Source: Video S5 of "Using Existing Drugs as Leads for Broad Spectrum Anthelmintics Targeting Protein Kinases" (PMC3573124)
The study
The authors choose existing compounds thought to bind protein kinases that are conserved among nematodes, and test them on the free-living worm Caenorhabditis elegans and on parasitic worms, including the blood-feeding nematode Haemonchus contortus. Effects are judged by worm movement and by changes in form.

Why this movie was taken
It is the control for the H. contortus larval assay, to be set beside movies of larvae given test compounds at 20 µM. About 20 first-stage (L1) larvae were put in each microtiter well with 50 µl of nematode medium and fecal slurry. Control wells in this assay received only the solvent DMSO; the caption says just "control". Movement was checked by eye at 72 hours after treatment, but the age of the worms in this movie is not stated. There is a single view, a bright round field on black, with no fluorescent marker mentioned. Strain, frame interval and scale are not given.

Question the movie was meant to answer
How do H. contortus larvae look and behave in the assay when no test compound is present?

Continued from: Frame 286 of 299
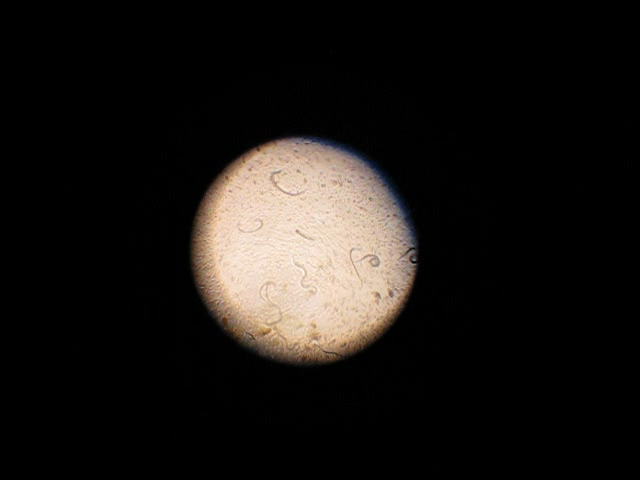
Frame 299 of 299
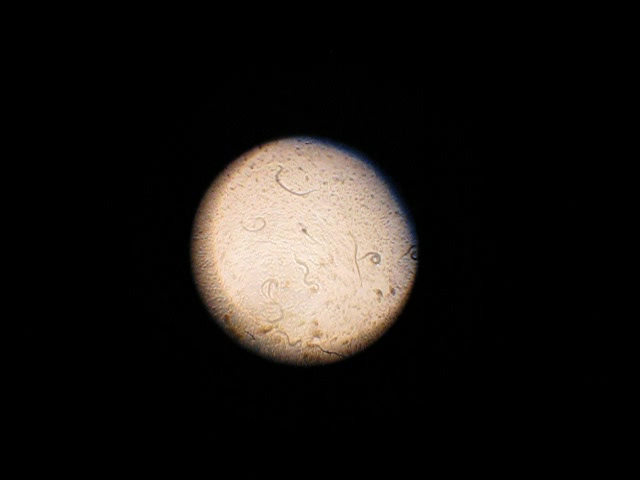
More larvae bend again, which confirms that their stillness was only a pause between strokes. The larva below the long one completes the release of its fold: the upper end swings up over several frames until the body is nearly straight, then leans slightly to the opposite side. The muscle that formed the fold has probably relaxed as the other side takes up tension. The upper larva opens its C while its thicker end turns outward into a small opposite bend, perhaps the start of another wave from the presumed head.

The small central larva's bar shortens, splits into two limbs and sends out a thin end, so my reading of an unfolding body was wrong: the limbs were still folded together. Its dark knot is probably body turned toward the viewer.

The long larva slightly tightens the hook at its blunt end, while the ringed larva and the one with several bends mostly hold. The untreated baseline is thus intermittent, reversible bending with pauses and little net travel, so brief stillness alone would not indicate drug damage.

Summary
*H. contortus* larvae move by bending a pressurized tube. In better-studied nematodes, body-wall muscle contracts on one side while the other relaxes, and the elastic cuticle and internal pressure resist collapse. This movie shows the bending; the nerve and muscle events are inferred.

Larvae held loops, hooks and gentle curves at frame 1 and were bending independently by frame 9. From frames 9 to 107, the long larva repeatedly formed bends at its blunt end, the presumed head, and passed them toward its taper, with folds starting about 40 and then 48 frames apart. After frame 145 its wave reversed: it slid tail-first round its own loop, and new bends arose at the taper and ran to the blunt end until about frame 256, ending as a held hook there. Held coils opened: the dark larva's by 71, the small central larva's by 85 and the small ringed larva's by 145. The many-bended larva was still until about frame 60, then slowly replaced its bends, which slipped toward its upper end for the rest of the movie. Around 284–286 most larvae paused, while one began to unfold; more moved by 299. Net travel was small: the long larva's body centre shifted about a quarter of its length between frames 6 and 256, after allowing for a slow drift of the whole specimen.

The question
Without a test compound, the larvae are slender and flexible, alternating between loops, C and S shapes and nearly straight postures. They bend intermittently and reversibly, with pauses and little net travel. Frames 1, 37, 145, 244 and 299 show the same animals in different shapes, the transitions between 16 and 107 show the repeated bending best, and those between 145 and 256 show backing.

The movie answers clearly for posture and movement in this one well, but only partly for the assay. It shows about ten larvae, their stage and age are not given, crowding near the lower clumps makes worms hard to tell apart, and without a frame interval no bending rate can be given. It cannot by itself show any drug effect or variation between control wells.

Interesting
First, the long larva switches wave direction near frame 145 and keeps the new direction for about 100 frames, suggesting separate forward and backward motor programs, as in *C. elegans*, where different motor neurons drive them [PMC5780044]. I am fairly sure of the reversal, less sure that it means backing, because the head is only presumed. Higher-magnification tracking of larvae with identified heads, followed by ablating candidate command neurons, would test it.

Second, larvae bend vigorously yet gain little ground. Weak grip in fluid, frequent deep coiling, or reversals that undo forward progress could explain this. I am fairly sure of the small displacement, but not its cause. Filming the same larvae in fluid, on agar and in more viscous medium, with curvature measured, would separate these; in *C. elegans* the wave itself becomes shorter and slower as viscosity rises [PMC4277086].

Third, activity differs strongly between neighbours: the many-bended larva lay still at first and then changed shape far more slowly than the long larva. It might have been resting, near a molt, or held back by the debris beside it. The difference is clear, its cause a guess. Following individuals through a molt, scoring pharyngeal pumping and response to touch, would test it; longer recordings would also show how long scoring must last to avoid calling resting larvae drug-affected.

